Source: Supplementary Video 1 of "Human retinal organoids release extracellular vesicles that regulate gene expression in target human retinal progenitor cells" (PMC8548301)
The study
The authors grow three-dimensional retinal organoids from human induced pluripotent stem cells (a cord-blood-derived line), collect the culture medium at days 42, 63 and 90 of differentiation, and ask whether it contains extracellular vesicles (membrane-bound particles shed by cells), what these carry, and whether they affect human retinal progenitor cells.

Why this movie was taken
It is a sample recording from nanoparticle tracking analysis of the day 63 material. No cells are in view. Per the methods, conditioned medium was cleared of cells and debris by centrifugation, diluted 1:20 in phosphate-buffered saline and placed in a NanoSight NS500. A laser lights the liquid and individual nano-scale particles are detected as points of scattered light; software follows each point to estimate particle size and number. There is no fluorescent label; the image is greyscale, a single panel. No clock or scale bar is printed, and frame interval and pixel size are not given.

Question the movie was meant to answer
Are particles detectable in this sample, and how do they behave in solution?

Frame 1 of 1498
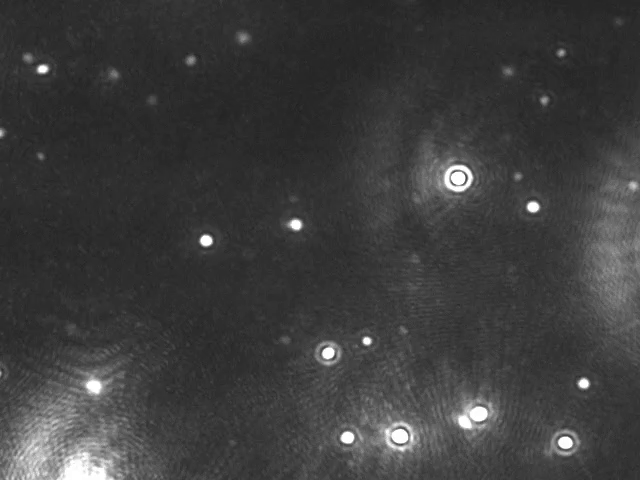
Retinal organoids at this stage generally contain dividing progenitors and early neurons, and such cells release vesicles by two main routes: multivesicular bodies fuse with the plasma membrane and release exosomes, or the plasma membrane buds off larger microvesicles. Either kind carries proteins and RNA in a lipid envelope and can be taken up by other cells, which is why the authors ask whether they affect progenitors. Here the cells are gone, leaving what they shed into the medium, along with whatever else survived centrifugation. Suspended particles should be jostled by water molecules, small ones diffusing faster than large ones, and the tracking will use that to estimate size.

In this frame the diluted medium clearly contains particles: roughly two dozen or more separate points scatter the laser. Most stand apart, so the suspension is largely dispersed; one close pair could be an aggregate or two particles overlapping at different depths. Their scattering ranges from barely detectable to saturating with diffraction rings, which suggests a mixed population, since scattering rises steeply with size, though composition, focus and position in the beam also matter. Without a label, vesicles cannot be told from lipoproteins or protein aggregates, and a single frame cannot show motion.

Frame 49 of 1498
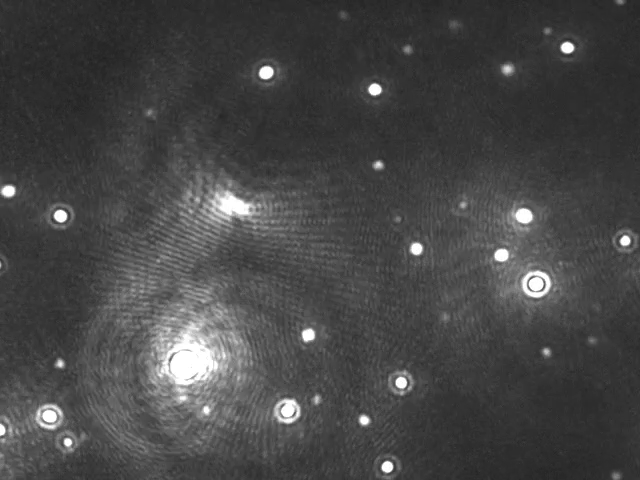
The suspended particles are being carried along together while each also wanders on its own. Most shift in one shared direction, so two well-separated particles cross much of the field side by side while new ones enter behind them. Vesicles cannot propel themselves, so this is bulk flow of the liquid, perhaps residual flow from loading or convection from laser heating. On top of it, the gap between those two narrows and then widens, as expected if water molecules jostle each independently. That relative movement, rather than the shared drift, carries the size information.

The close pair I called a possible aggregate separates and changes orientation, which favours two independent particles. A strong scatterer dims and then flares to saturation as it rises from the lower edge, if it is the same particle throughout. It probably moved through the beam or focus, or tumbled as an irregular clump, so momentary scattering is a poor guide to size.

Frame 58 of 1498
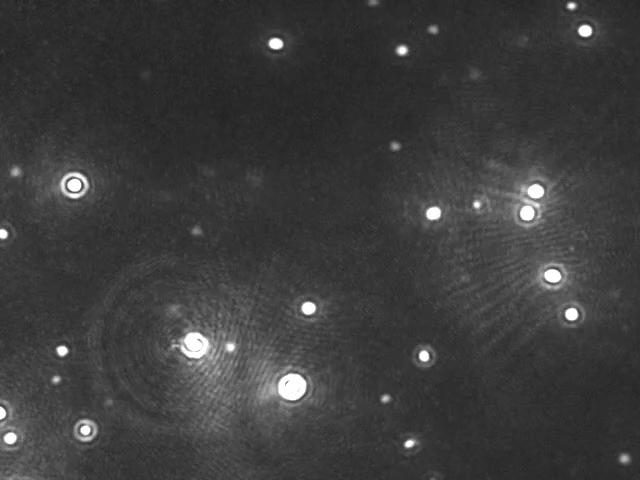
The particles keep riding a shared flow while thermal jostling moves each one separately. Nearly all shift in the same oblique direction, but by unequal amounts: within one cluster, one scatterer moves far less than its neighbours. Another catches up with a strong scatterer, roughly halving the gap between them, yet the two remain distinct. Their approach is no evidence of binding or fusion, because they may lie at different depths.

The saturating particle from the last note shrinks sharply in apparent size while a nearby one flares. Opposite changes so close together argue against a uniform change in laser power, and fit particles crossing focus or an uneven beam, or irregular ones tumbling. A diffuse flare elsewhere collapses within a couple of frames to faint blurs. It could be a large aggregate leaving focus or interference between scatterers; nothing here shows a vesicle bursting. Displacement corrected for drift therefore remains the better guide to size.

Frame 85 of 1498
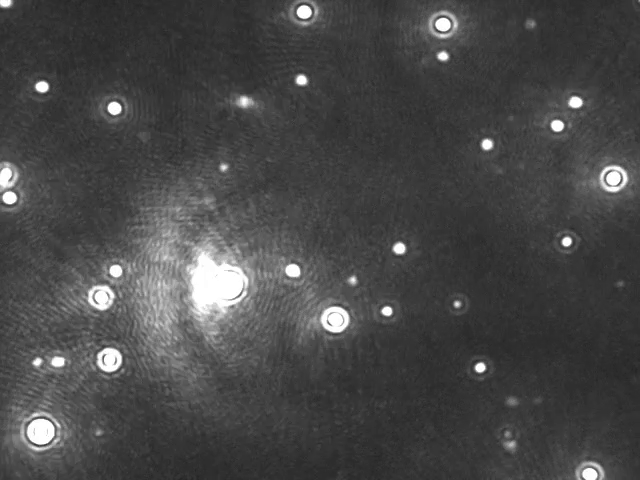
The shared flow still carries the suspension obliquely across the field, but one strong scatterer now behaves differently from its neighbours. It flares into a lopsided glare, falls within a few frames to a small, irregular core, recovers, then flares again, while a strong scatterer beside it stays fairly constant. Of the explanations I offered earlier, repeated flaring in one particle fits a large, irregular body tumbling in the laser better than a single pass through focus. It is probably an aggregate or residual debris rather than one round vesicle, though bobbing in depth or overlap with a second particle remains possible.

Elsewhere, a close pair nearly merges, then separates with both members intact, and a fainter particle beside the flaring one moves steadily away from it. Both fit independent diffusion, with no sign of lasting attachment. The suspension therefore still looks largely dispersed, and the flaring body's glare could complicate tracking of fainter particles nearby.

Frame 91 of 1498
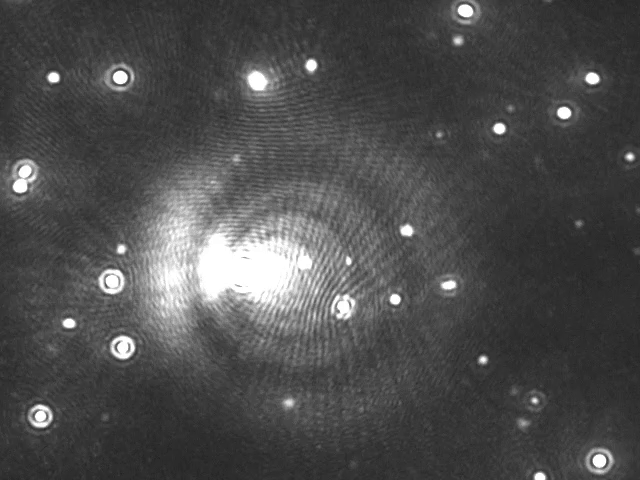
The large irregular body probably keeps tumbling as it drifts, throwing more laser light to its other side. Its glare, mostly on one flank before, now spreads across both sides of its core, while it travels with roughly the same oblique flow as its neighbours. Swelling or bursting is a poor explanation, because the core persists and no fragments separate; a change in depth or an overlapping second particle remains possible. Light from this body interferes with light from nearby particles, so the broken ring around one neighbour need not mean that its shape changed. The glare also engulfs another particle, the interference with tracking I suspected earlier.

Away from the glare, independent diffusion continues. One particle shifts slightly against the sideways drift, and a close pair separates as its weaker member fades. Another pair nearly merges, then resolves again in a new orientation; loose association or chance overlap would both fit.

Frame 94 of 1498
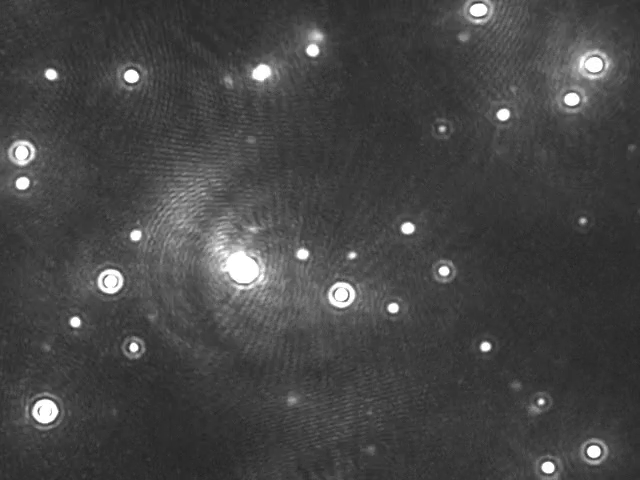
The large body has stopped throwing a broad glare but remains whole, which fits continued tumbling of an irregular aggregate or debris particle. Its scattering contracts to a compact, slightly lopsided core that has barely moved, with no fragments leaving it; a change in depth remains possible. The particle lost in the glare reappears beside it, still separate, and the neighbour's broken ring is whole again. Both support interference between scatterers rather than damage or binding.

Most particles still share a drift, but jostling by water molecules continues to separate their paths. One moves against the drift while the neighbour with the restored ring moves with it, and the close pair far from the body roughly doubles its gap. That favours chance overlap over the loose association I allowed for in such pairs. One strong scatterer flares as another dims, again fitting movement through depth or reorientation rather than a change in vesicle size.

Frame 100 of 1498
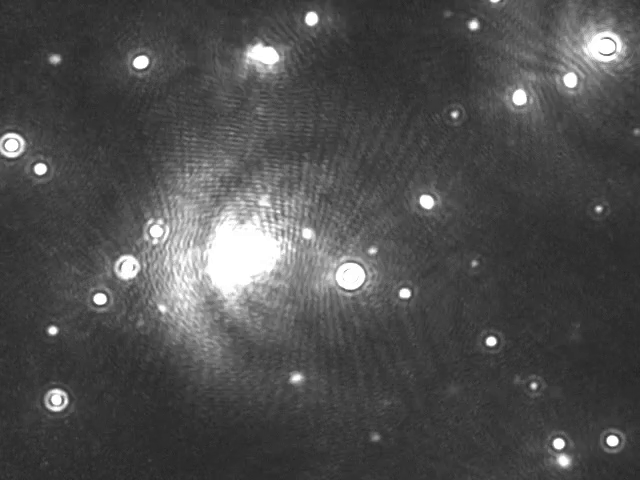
The large body flares again while drifting little, which fits an irregular aggregate or debris particle still tumbling in the laser. Glare first breaks out on one flank beside a still-outlined core, then covers the core and persists. No fragment visibly leaves, though saturation could now hide one. As the glare returns, a nearby particle's ring breaks into beads, strengthening the case for interference between scatterers. A second, smaller body above it also swells into a lobed glare, so it may be another clump, or a particle overlapping a neighbour.

The suspension keeps drifting obliquely, but water molecules still jostle particles independently: of two stacked neighbours, one follows the drift while the other slips against its sideways component. Two ringed particles fade to faint spots while a blurred one sharpens, probably because they are moving through depth. The vesicle-sized population sampled here is therefore always changing, and each particle can be tracked only briefly.

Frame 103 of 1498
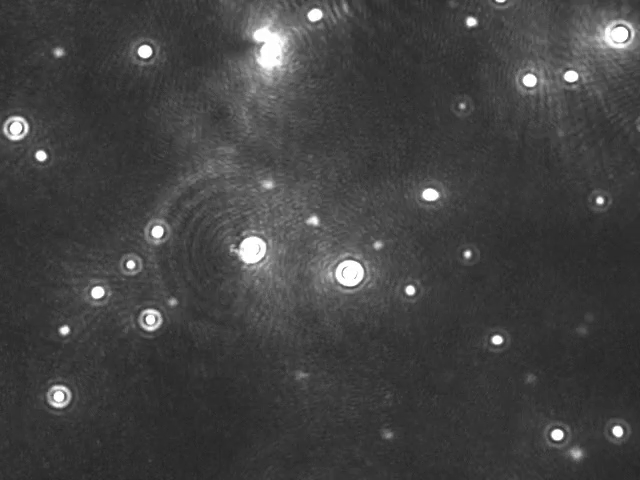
The large body is probably still tumbling, and it comes through this flare whole. Its glare collapses to a compact core with a small ragged projection on one flank, which may be part of an irregular aggregate or an interference effect. Saturation could have hidden a fragment last time, but the faint particles around the core now match ones already there, and the neighbour's beaded ring is whole again. One ringed scatterer seems to appear from nothing, yet it lies on the path of a ringed particle that faded to a faint spot just before, so it has brightened again rather than broken away from the body. Another ringed particle nearby fades meanwhile.

The second body resolves into two lobes, turned and farther apart than before. That fits a rotating two-part clump or two particles separating. Most particles keep their shared drift, but one pair closes its gap while another widens, as independent jostling by water molecules would produce.

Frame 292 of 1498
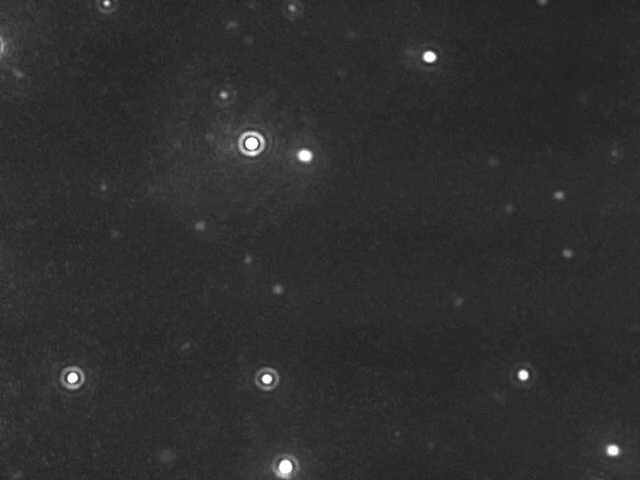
The drifting liquid replaces most or all of the earlier particles, and the sampled volume now holds about half as many strong scatterers. The large body crosses obliquely and leaves at the upper edge, flaring and dimming several more times on the way. It wanders about as much as ordinary scatterers, which argues against a body many times larger than they are. A second very strong scatterer enters from the lower left, erupts into broad glare, shrinks to an ordinary ringed spot, and flares twice more before fading near the top. It can be followed throughout, so one particle can pass repeatedly between ordinary and extreme scattering without being lost or broken. Below it, two particles touch, turn about each other, then separate, which favours chance overlap over binding.

Once these bodies leave the beam or focus, the background darkens and many faint particles stand out. The haze was therefore mostly their stray light, not a property of the medium, and may have hidden small or deeper particles. The thinning is probably chance variation in what the flow delivers; settling or a depth change could contribute, but nothing shows vesicles dissolving. Reliable counts need averaging over many such volumes.

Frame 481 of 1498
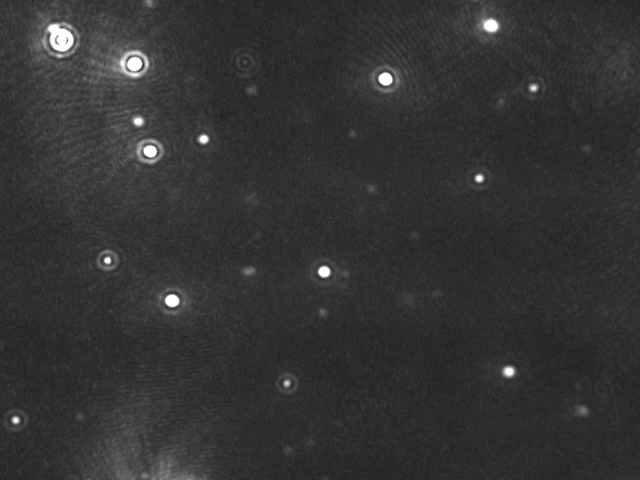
The flow has brought a richer part of the suspension into the beam, so the sparse spell did not mean that vesicles were being lost. Strong scatterers become fewer still at first, then appear, many near one side, and are now spread more widely. This favours chance variation in what the flow delivers over my alternative of steady settling, though uneven mixing or a depth change could contribute. The shared drift has meanwhile slowed to little more than half its starting speed, if the frames are evenly spaced, as residual flow from loading would as it dies away. Fringes and patchy glare return with the strong scatterers, supporting the earlier reading that haze is their stray light.

One saturating scatterer has a ring inside its core, but this is not a vesicle's lumen: particles this small are below optical resolution, so defocus or saturation probably makes the pattern. A second scatterer, clearly separate shortly before, now touches its flank, so this is an encounter and not a body that arrived joined. Two other close pairs can be followed: one turns several times with its members almost touching until the weaker is lost, and the other overlaps, opens, overlaps again and parts. Such changing gaps argue against rigid attachment, though brief sticking is not excluded.

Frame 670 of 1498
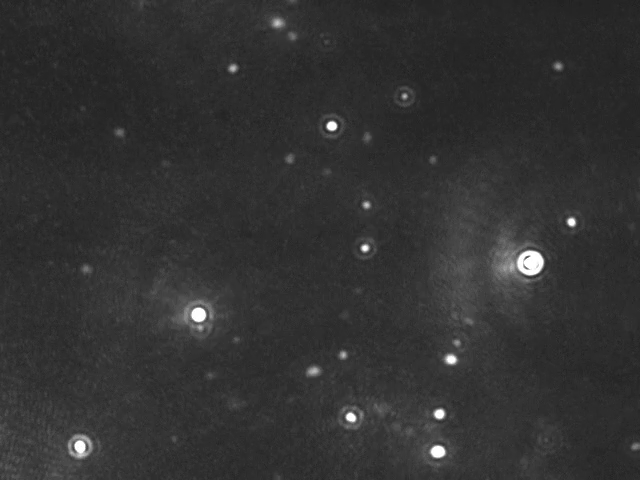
The flow keeps renewing the suspension, and it carries one large scattering body about half-way across the field without breaking it up. The patchy glare at the lower edge last time was probably its stray light, since the body enters there next and then drifts obliquely upward. A second strong scatterer follows a roughly parallel path, as bulk flow predicts. A smaller particle beside the large body swings from below to above it as both drift, which suggests independent jostling rather than attachment.

The body's scattering weakens and recovers several times, probably through changes in depth, beam position or orientation. Its glare stays on the same flank throughout, so the lopsided glare I linked to tumbling earlier may owe more to illumination geometry than to an irregular shape. It also shows an inner ring, which supports an optical origin for that pattern. The touching pair from the last note comes apart before it drifts out at the top, which favours chance overlap over binding.

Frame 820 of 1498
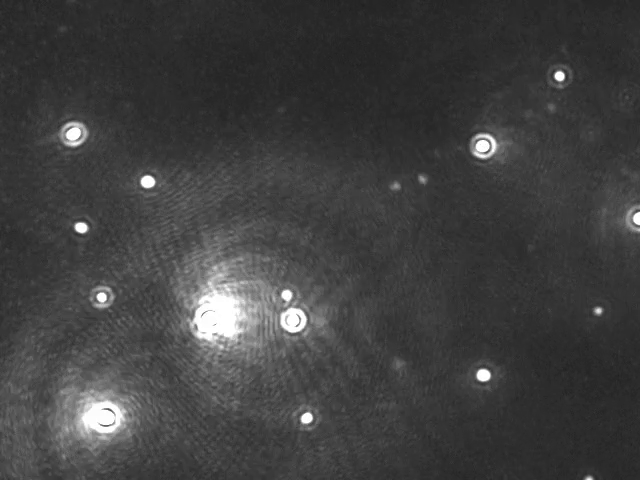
The flow has brought several strongly scattering bodies into the beam, probably large vesicles, aggregates or debris, and has carried the earlier large body away. Most particles that can be matched still drift obliquely upward. Two neighbours appear to travel together late in the interval, yet their gap widens slightly. One of them, modest at first, then erupts into a saturating glare. A vesicle would not plausibly grow that much while drifting so short a distance, so reorientation or movement through the beam or focus is more likely, though an overlapping particle could contribute.

That glare spreads from one flank, while another body below throws its glare mainly to the opposite side. This weakens my last suggestion that illumination geometry sets the flank, and makes each body's own shape, orientation or depth more important.

Faint particles are now sparse even where the background is dark, so stray light cannot explain their scarcity everywhere. Chance sampling or a shift in depth probably contributes, but vesicle loss is not shown.

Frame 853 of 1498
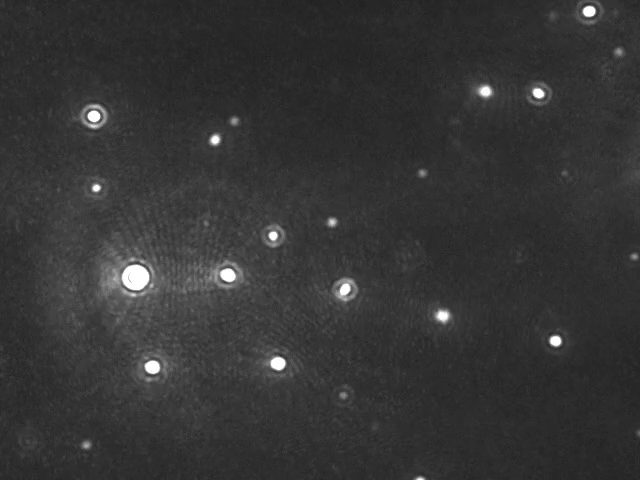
The flow is slow enough here for individual particles to be followed, and they change how much light they scatter far faster than vesicles would plausibly grow or shrink. Most drift obliquely upward by unequal amounts. The saturating body weakens, flares three more times, then contracts to an ordinary ringed spot. The strong body below it flares partly in step with it and also fades, while a modest ringed particle beside them abruptly becomes the strongest scatterer in view. The particles as a whole hold steady, so laser power is not the cause. Repeated flares in one body favour rotation of an irregular particle or bobbing in depth over a single pass through focus, and the partly shared timing suggests that interference between the two bodies adds to them.

A smaller particle emerges from the first body's glare and moves steadily away. It was probably overlapping, as I allowed last time, but detachment of a loosely bound piece cannot be excluded. The body flares again after they separate, so overlap alone does not explain its flaring. Elsewhere a faint companion passes from below to above its stronger neighbour, consistent with independent diffusion.

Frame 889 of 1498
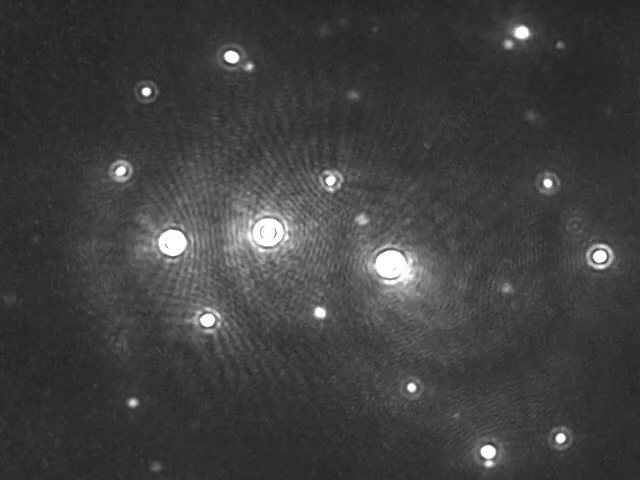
The particles continue to drift together up and across the field, but their scattering flickers much faster than any vesicle could plausibly change size. A strong body flares, contracts to a small core while its neighbours stay separate, then flares again. The particle beside it jumps from modest to saturating; it is the same body that erupted repeatedly before, so its ordinary spell was only a pause. A small particle below them dims and recovers repeatedly along a traceable path. Flicker is therefore not confined to large bodies, which weakens my use of it as evidence for aggregates or debris. Rotation of non-round particles, bobbing in depth and changing interference could all contribute. When the strong body contracts, broad, slightly off-centre rings appear around it, perhaps from interference with a second particle at another depth.

Water molecules still jostle neighbours independently. A faint companion in the upper pair stays near its partner, but their gap widens and then closes, which argues against rigid attachment. Another companion swings from above to below its neighbour. A newly arrived pair closes almost to touching, leaving binding or chance overlap possible.

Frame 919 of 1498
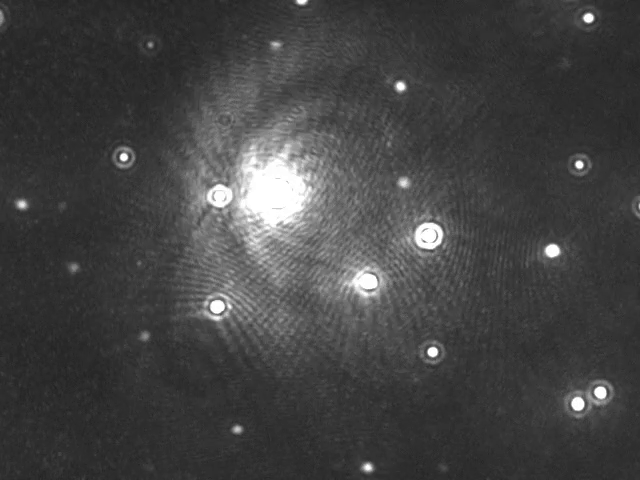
The suspended particles keep drifting together, but chance jostling and perhaps slightly different flow at different depths rearrange their spacing. The newly arrived pair I thought might be bound now comes apart: its faint companion swings from below to beside the stronger particle, then falls steadily behind. That favours chance overlap. The upper pair's gap also widens, while another two particles at lower right approach until their rings nearly meet, still resolvable and not evidence of fusion.

The large central body flares, shrinks to a compact core with no fragment visibly leaving, and flares again. A strong neighbour shrinks and recovers as the first flare rises and subsides, and a faint particle beyond it becomes saturating, then weakens. This staggered timing argues against laser fluctuation and fits rotation, depth changes or interference. The central body climbs with little sideways drift while its left-hand neighbour closes over a third of their gap, so subtracting one average drift may leave some flow in the size estimates.

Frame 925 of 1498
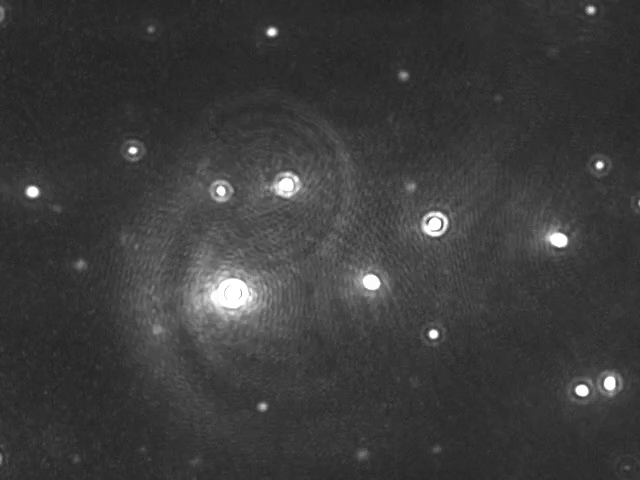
The strongest scattering passes from one body to another while the particles themselves stay intact. The central body's broad glare narrows to one flank, then collapses to a compact ringed core with no fragment visibly leaving. A formerly modest particle below and to its left saturates, and one near the upper edge strengthens from faint within a couple of frames. Such opposite changes again fit rotation, movement through focus or the beam, or changing interference, not vesicle growth. The central body's left neighbour dims as the glare collapses, so part of its earlier strength may have been interference.

Water molecules still jostle particles within the upward flow: one faint particle advances far along the oblique drift, a strong scatterer right of centre barely moves, and two others slip against the sideways drift. The central body's gap from its left neighbour now widens slightly, weakening my hint of differential flow, though not excluding it. The near-touching lower-right pair turns and then separates slightly, which favours chance proximity over rigid binding.

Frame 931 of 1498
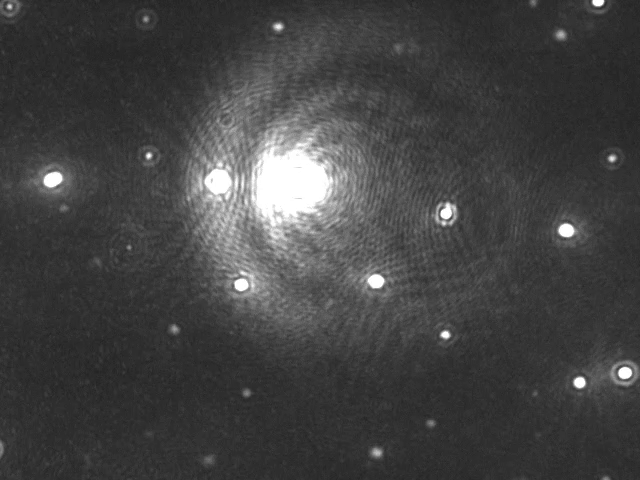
Intense scattering shifts back to the central body, but the order of events shows that each particle's signal also changes on its own. The particle below and to its left shrinks from saturating to an ordinary ringed spot, and the left neighbour strengthens to saturation, while the central body is still compact. Only afterwards does the central body erupt into broad glare, mainly on its left flank. The neighbour can therefore strengthen without that glare, which weakens my last suggestion that interference from it supplied part of the neighbour's strength. Rotation or movement through focus or the beam remains likely; growth of a vesicle does not.

The central body drifts sideways while its left neighbour slips the other way, and their gap widens steadily. Having earlier closed, it now reads more as random jostling than a lasting difference in flow. The lower-right pair, recently near touching, separates by more than half its former gap, strong support for chance proximity over binding.

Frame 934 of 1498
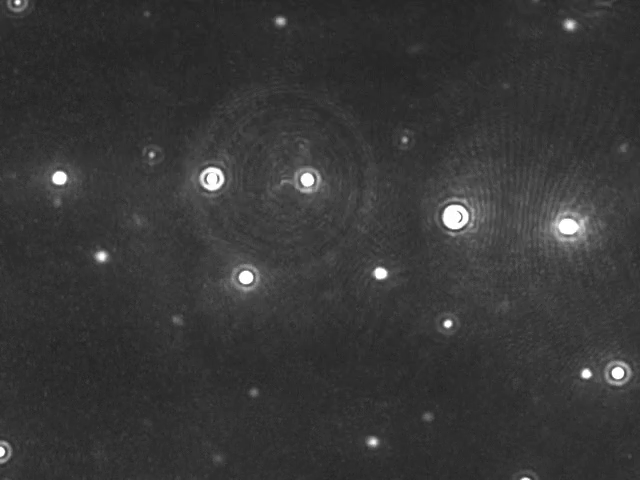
The central body stops throwing its broad glare yet stays whole, which again fits rotation or movement through depth rather than rupture. It contracts to a compact ringed core that drifts on with its neighbours. A faint curved wisp on its left flank could be a projecting strand, but it lies where the glare was, so residual interference or compression is at least as likely. The left neighbour remains strong without the glare, supporting intrinsic scattering over borrowed light. A newly visible faint ringed particle to the upper right may have been masked by the glare or moved into focus.

Meanwhile a modest particle farther right strengthens to saturation while slipping slightly downward against the shared upward drift, and fringes now fill the space between it and its strong neighbour, as expected if their scattered light interferes. The lower-right pair, which had just separated, closes by nearly a third: this reversal is what independent jostling by water molecules produces, and neither gap implies attraction or binding.

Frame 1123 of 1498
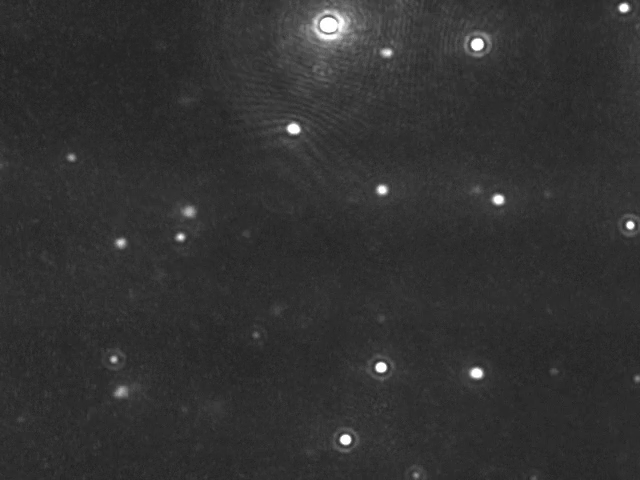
The flow keeps renewing the suspension while individual particles, probably vesicles and other shed material, stay intact as their scattering rises and falls. The central body flares several more times, contracts to an ordinary ringed spot, strengthens once more near the top and drifts out, with no fragment visibly leaving. Over its passage it wanders about as much as ordinary scatterers, so it is unlikely to be many times larger than they are. Its left neighbour dims and recovers on a similar path. A modest particle to their right strengthens into the main glare, contracts again and leaves sideways. The particle once below and to the left of the central body can be followed almost throughout, to the ringed spot now near the upper edge, so some particles allow longer tracking than I suggested earlier.

Two newer particles rising from the lower edge close their gap, widen it, then close it again, as independent jostling by water molecules would produce. Two mid-field particles strengthen, probably from faint spots, which fits movement in depth. The strong scatterer now at the top also grew from a modest one.

